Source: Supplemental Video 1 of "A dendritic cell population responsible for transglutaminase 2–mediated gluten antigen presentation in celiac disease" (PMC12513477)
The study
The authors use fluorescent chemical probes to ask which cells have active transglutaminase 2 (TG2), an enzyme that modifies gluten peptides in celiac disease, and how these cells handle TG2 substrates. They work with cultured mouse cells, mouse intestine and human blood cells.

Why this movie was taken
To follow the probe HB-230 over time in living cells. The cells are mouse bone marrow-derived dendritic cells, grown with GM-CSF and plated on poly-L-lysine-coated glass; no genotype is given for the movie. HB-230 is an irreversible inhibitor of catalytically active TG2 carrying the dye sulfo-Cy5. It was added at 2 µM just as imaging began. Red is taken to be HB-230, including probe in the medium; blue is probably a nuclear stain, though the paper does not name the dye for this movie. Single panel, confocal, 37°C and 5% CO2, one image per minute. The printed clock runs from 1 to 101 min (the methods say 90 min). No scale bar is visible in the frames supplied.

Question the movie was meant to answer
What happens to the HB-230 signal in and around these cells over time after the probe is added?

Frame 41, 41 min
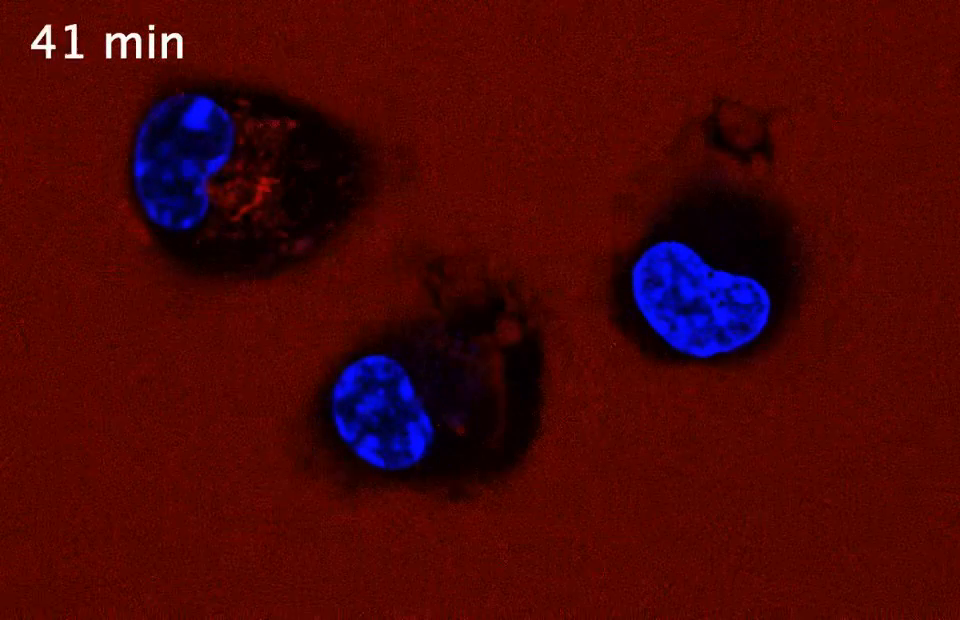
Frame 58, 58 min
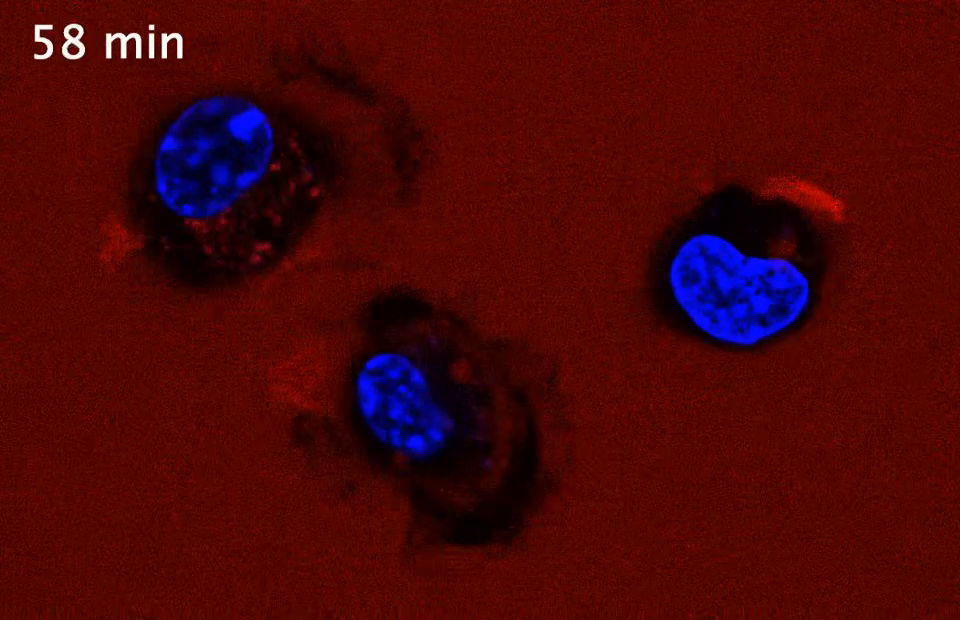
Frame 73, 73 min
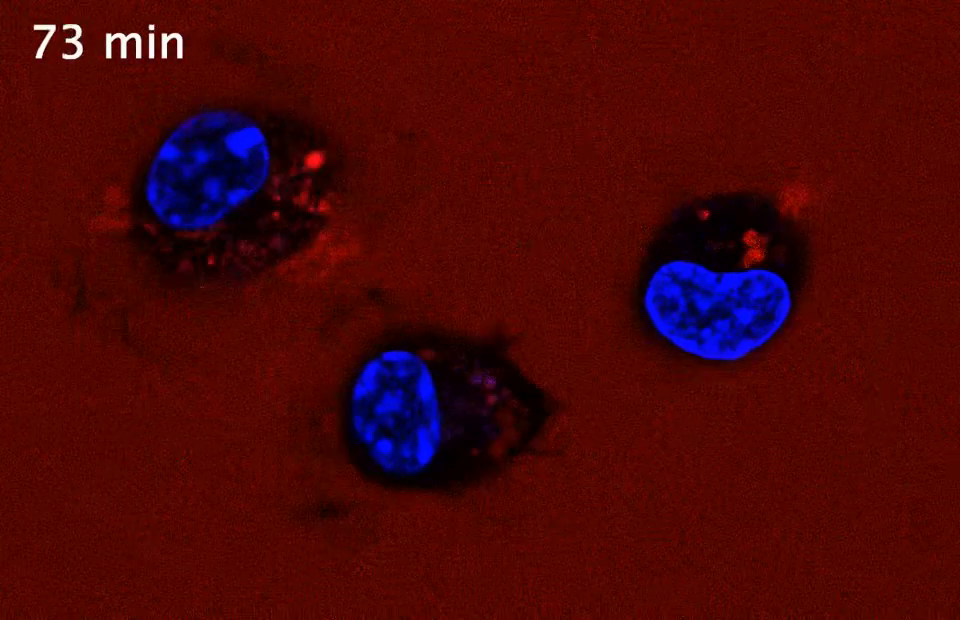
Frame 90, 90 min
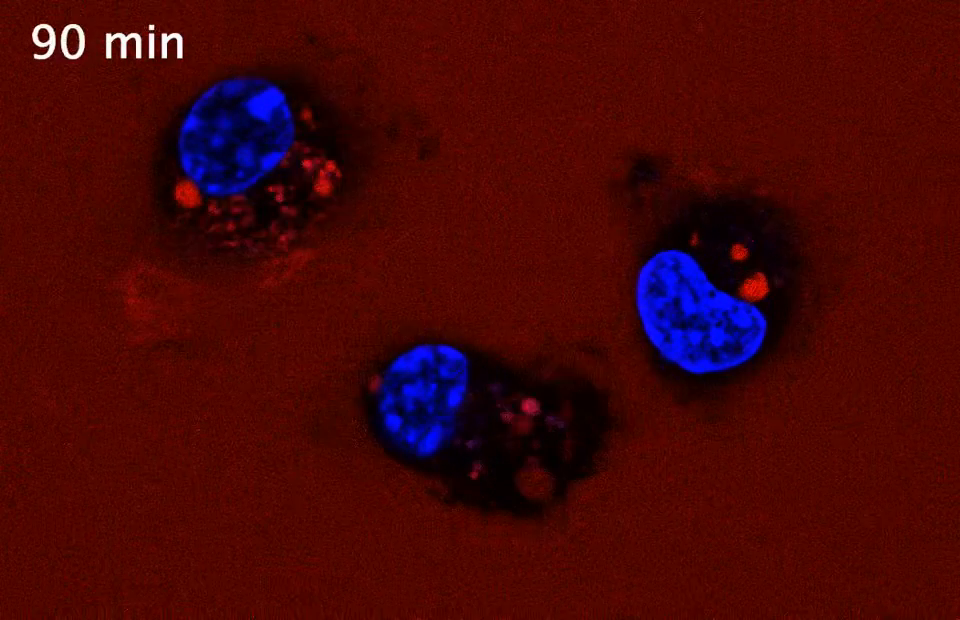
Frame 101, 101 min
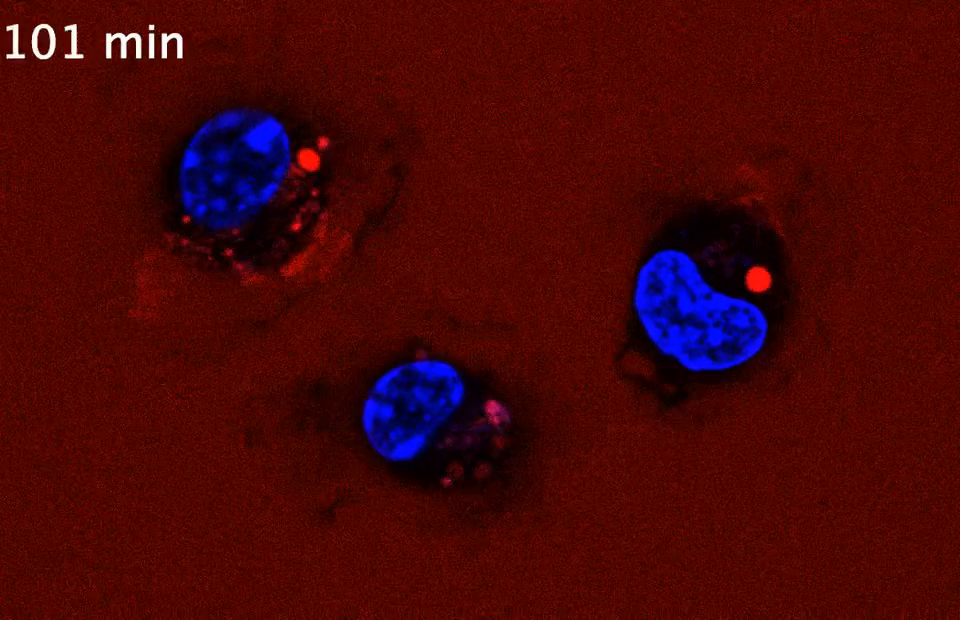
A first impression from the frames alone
A surface-held patch of HB-230 persists and shifts along the margin while vesicles fill, then fades as one body brightens. The frames show bright material beside this cell at 49-52 min, a crescent on its margin at 55-63 min, and a smaller patch still at that margin at 66-81 min, lying nearer the opposite stretch of edge at 86 min and almost gone by 89-92 min. The notes stressed shrinkage by 64 min, but the patch outlasts the onset of vesicular signal at 70 min. Its final loss overlaps the strong brightening of the notch body (83-92 min). Inference: a surface cap of probe-bearing material may be fed into the cell in portions (nibbling or capped receptor uptake), a route that differs from fluid uptake. Drift, detachment, focus change, or probe bound to the cell's own lamella are alternatives, and the timing is only a correlation in one cell.

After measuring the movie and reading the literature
Immune cell catches drifting bright clump, later fills
In one of three dendritic cells, a ragged dye-rich clump drifted in from outside and a remnant stayed at the cell's edge for about half an hour, and bright dye-filled compartments appeared inside that cell roughly 20 to 25 minutes after contact, but whether the cell ate the clump was not shown and our test for a transfer came out negative.

Dendritic cells drink fluid, take up ligands by receptors and eat particles. This movie was meant to show a soluble TG2 probe being endocytosed. The first reader saw a bright patch on one of three cells persist, shift along its edge and fade as an internal body brightened, and suggested a surface cap fed in by portions.

The test for that link came out negative. Minute-to-minute changes of patch and interior are unrelated (rho 0.08, P=0.59), also after detrending (rho -0.006). One plane makes this a weak test, but nothing positive supports transfer beyond order and place. Tests of inside versus outside cannot be run on this file.

What is seen is a patch with a different beginning. At 43 min ragged red material enters at the bottom of the field, more than 230 px from any cell, breaks up and reaches the kidney-nucleus cell at 45-46 min. It is 1.5-2.1 times the medium, with almost no blue. It is therefore not a cap made by that cell. Much of it leaves the plane, and a crescent is back at 55-56 min. A piece remains in every frame from 55 to 82 min and lies further round the rim at 84-89 min.

The interior shows only dim, sub-medium spots at 2, 4 and 52 min, fluid-like vesicles at 58-59 min, and vesicles above 1.5x medium first at 65 min and in every frame from 70. A dim ring in the notch fills between 83 and 85 min, probably by fusion of vesicles already there. Patch rises while inside first rises, flickers to zero at 83 and 85, and red rim streaks return at 97-101 min, so part of the 'loss' may be focus.

The other two cells do not repeat it. Cell A filled at 19 min, before its first sizeable patch at 31. Cell B had one at 50 min and passed 1.5x medium only at 87, in 5 frames. The sequence is clear in 1 of 3 cells, and coincidence is at least as likely as feeding.

The paper reports puncta and their merging, not the clumps; Fig 2C at 90 min has a similar red clump outside one cell. Debris uptake and nibbling by phagocytes are known (PMC6962235). What is left is a caution for this one cell: its late bright body cannot be credited to soluble probe alone, nor to the clump. Z-stacks with a surface quencher, filtered probe and TG2-null cells would decide.

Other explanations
1. Coincidence with ordinary TG2/LRP1 or fluid uptake in a late-starting cell: about 55%. FOR: cell A filled at 19 min before a sizeable patch; no coupling; round vesicles at about medium level in C at 58-59 min look fluid-filled. AGAINST: C was without hot vesicles for 64 min and the first lie on the patch side; one cell, so weak.
2. The 83-85 min brightening is fusion, condensation or movement into plane of vesicles already present: about 75%. FOR: several vesicles gather at the notch at 77-82 and a ring fills; inside goes 61k (82) to 163k (85), more than the 48k of patch lost (different baselines, so only a rough comparison).
3. Patch loss is partly drift, detachment or focus: about 60%. FOR: flicker at 50-56 and 83-86; red streaks again at 97. AGAINST complete early detachment: present in every frame 55-82.
4. Cap of the cell's own labelled surface: under 5% for the arriving clump. The rim streaks at 97-101 could be own surface.
5. Dead-cell DNA or nuclear-stain bleed-through: not supported, blue in flakes is 1.4-3.4 units at 44-59 min; DNA-free debris is not excluded.

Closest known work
Nearest: PMC6962235 (review of necrotic debris uptake, opened): macrophages and dendritic cells engulf debris, by macropinocytosis-like ruffling or 'nibbling'. Same kind of behaviour; differs in cargo, and no HB-230. What is left as new is only that a dye-rich clump is caught in this probe's own video, in 1 cell.
PMC12513477 (source, opened): same movie, reports vesicles and merging, not the clump.
PMC13437925 (TG2/LRP1 review, opened): lists phagocytosis of particles and debris beside macropinocytosis and receptor uptake; no clump capture in the passages read.
PMC3843813 (opened): macrophages hold agglomerates in surface-connected compartments; different cell and particle.
PMC8850298 and PMC7956485 (trogocytosis, abstracts only): nibbling between cells.

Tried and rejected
Own-surface cap as source of the clump: rejected, tracked from the field edge. Minute-by-minute transfer: not detected, raw or detrended. First segmentation gave no output; replaced. Strict enclosed-vesicle detector misses crowded vesicles in A and B, so timing uses a check instead; that mask can include rim pixels, so A and B times are approximate. Apparent inside sums at 9, 42, 45, 67 min in C: checked by eye, no bright vesicle. Nuclear area as focus proxy: no relation to patch (rho 0.05), a weak test. DNA-rich debris: no clear blue in flakes. Patch versus inside in other cells: A rho -0.10, B rho -0.36 with P=0.01, so an inverse level relation is not special to C.

